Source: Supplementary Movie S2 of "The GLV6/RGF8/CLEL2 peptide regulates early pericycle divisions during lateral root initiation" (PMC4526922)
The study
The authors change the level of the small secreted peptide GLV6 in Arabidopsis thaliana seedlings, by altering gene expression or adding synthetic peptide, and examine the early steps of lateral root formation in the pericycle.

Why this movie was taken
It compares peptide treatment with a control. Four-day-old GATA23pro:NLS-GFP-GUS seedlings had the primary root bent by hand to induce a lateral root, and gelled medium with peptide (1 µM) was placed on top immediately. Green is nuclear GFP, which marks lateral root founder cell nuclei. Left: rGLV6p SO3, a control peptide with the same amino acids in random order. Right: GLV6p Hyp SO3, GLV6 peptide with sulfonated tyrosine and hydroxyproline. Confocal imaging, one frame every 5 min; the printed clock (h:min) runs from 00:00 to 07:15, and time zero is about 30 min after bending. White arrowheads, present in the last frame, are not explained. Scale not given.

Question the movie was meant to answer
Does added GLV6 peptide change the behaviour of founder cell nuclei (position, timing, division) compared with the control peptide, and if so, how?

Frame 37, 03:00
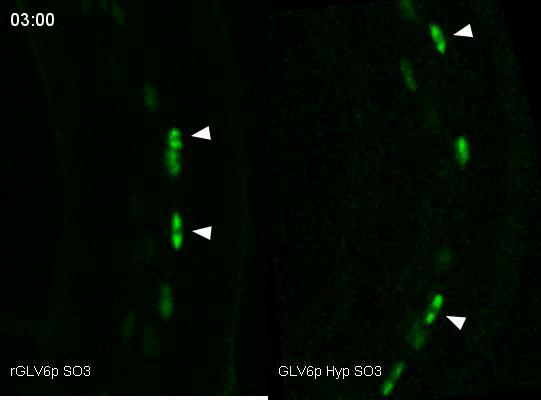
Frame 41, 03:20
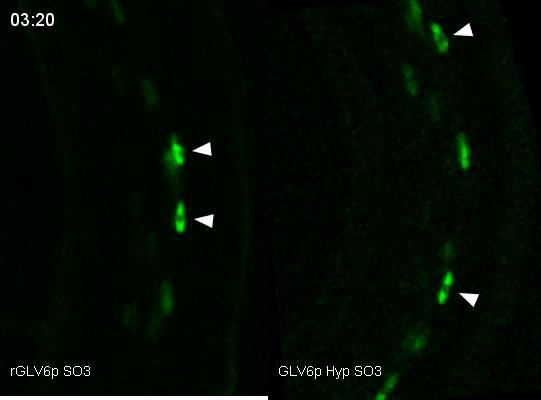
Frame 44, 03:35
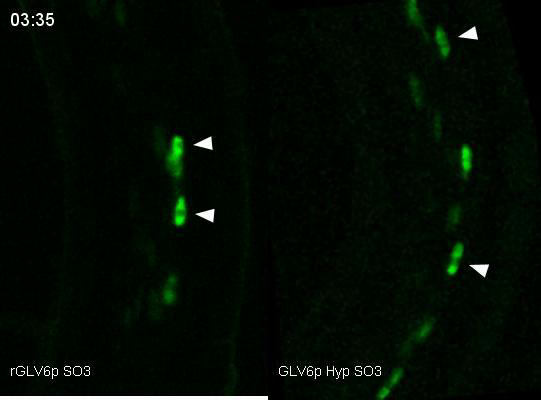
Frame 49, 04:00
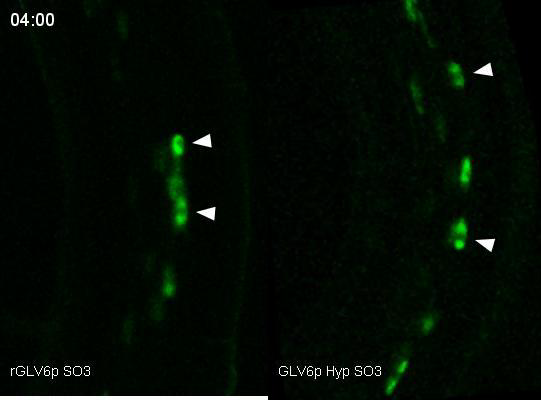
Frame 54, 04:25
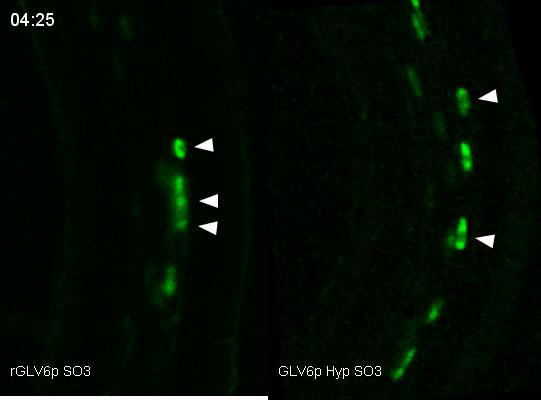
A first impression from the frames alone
A shuttling nucleus crosses the level of its neighbours' shared wall, then probably divides beside it. Frames: around 03:40 the fainter nucleus straddles the axial level where, at 04:55, the upper marked cell's haze stops abruptly. By 04:00 it lies beyond that level. Overlapping material disappears around 04:45, and a faint pair later sits between the lower marked daughters and spreads until each lies near one of them. Knowledge: a nucleus does not pass through an end wall, so this one should belong to a cell at another depth whose own ends lie elsewhere. Inference: if its end wall is not at that level, yet its nucleus settles and divides there, the positional cue may be shared across files (for example an auxin maximum) rather than read from each cell's own end wall. Lineage across the overlap is probable, not certain.

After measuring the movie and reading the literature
Passing nucleus probably belongs to a neighbouring cell row
In one control root a fainter nucleus slides past the level where two bright founder cells meet, so it probably lies in a neighbouring cell row with offset walls; which wall it was heading for cannot be told, and nothing requires a cue shared between rows.

The data are one nucleus in one control root, without a wall or depth marker. Two parts of the story could not be secured: which cell the passing nucleus is paired with, and which later spots are its daughters.

When a founder cell enters mitosis its nuclear GFP spills out and briefly outlines part of the cell. The hazes of the two marked cells stop sharply at y ~177 from opposite sides (frames 50-53 and 59). This is very probably their common wall, as the first reader supposed.

The fainter nucleus crosses that level: above it in frames 42-43, straddling it in 38-39 and 45-46, wholly below by 51, with negligible axial drift in the usable background. It breaks down between frames 57 and 58. Its haze then appears to continue above the level, but only one of two measured windows separates it from leakage of the upper marked nucleus. A trough in frames 47-50 and a pinned upper tip in 51-57 keep a two-nucleus reading alive. The best reading is still that this nucleus lies in another file with offset walls (about 70%).

I had proposed that it pairs with the faint nucleus below. A check weakened this. Their distance shrinks by 88 px between frames 13 and 49, but 79 px are the lower nucleus's travel, and the passing nucleus closes on both marked nuclei too. Break-down within 5 min is equally true of the upper marked nucleus, and the known pair differs by 45 min, so synchrony does not identify partners. The lower nucleus's haze does start near y 236-242, close to where the passing cell's haze seems to end, but that end is masked by a bright daughter and within noise beside it. I give this pairing about 40%.

The first reader's shared cue is not supported. The nucleus stops about 16 px beyond the level, and nothing reports a cue. It is not excluded. The daughter lineage is not established: three mid-depth spots appear and one division cannot give all three.

Movie S1 also has fainter moving nuclei between its marked pair, but crossing cannot be tested there. The source paper's Fig. 6 measures marked pairs only, and its supplementary figures show other experiments. A review already states that 6-8 files join the primordium. What is left is one illustration of expected geometry, and a hint, from four nuclei, that offset files divide within 45 min.

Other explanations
1. Shared positional cue across files (first reader): about 10%, essentially untested. For: F passes the U-L level and divides near L, and the pairing with B that would replace it is not proven. Against: its centre at break-down is about 16 px past the level, not at it; no cue or auxin reporter is present.
2. Two nuclei either side of an F-file wall also near y 177: about 15%. For: trough and small dot in frames 47-50, upper tip pinned at y 176-178 in 51-57, later spots on both sides of the level. Against: one body without a trough at y 177 in frames 38-39 and 45; no second nucleus is uncovered when U dissolves.
3. Drift or focus artefact: about 3%. Against: a check, U stationary at y 144-149 over frames 43-58.
4. Within the offset-file reading, F has a partner other than B, or none (single-cell initiation): about 30%. For: convergence and timing do not single out B. Against: B's haze edge near y 242 lies close to the apparent end of F's haze.

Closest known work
Nearest: PMC6433717 (opened by keyword), a review stating that 6-8 xylem-adjacent pericycle files join Arabidopsis primordium formation and that one or two founder cells in the longitudinal plane take part. Same: several files initiate together. Left as new: only one illustrated case of a nucleus passing the level of a neighbouring file's wall.
PMC8227676 (opened by keyword): founder nuclei migrate to their common wall; no offset-file case in the passages read.
PMC4526922 (source, opened): same migration, marked pairs only.
PMC9885164, PMC3572949 (opened by keyword): background; passages read do not report it.
von Wangenheim 2016, cited by the review, was not retrieved, so absence from print is not established.

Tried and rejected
Specificity of F-B convergence: failed; F also closes on L and U, and B supplies 79 of 88 px. Synchrony as a sign of pairing: rejected, since the known pair L-U is 45 min apart. Unmasked search for the F-B junction: F's end within noise, B's edge at y ~242. Haze template fit: supports F in 1 of 2 windows. Gaussian fits of the faint pair: unstable fluxes beside near-saturated daughters. Haze at x168-173 above the wall: contaminated by a deeper nucleus. Right-hand background registration: erratic, probably arrowheads. Peptide root: no usable wall level.

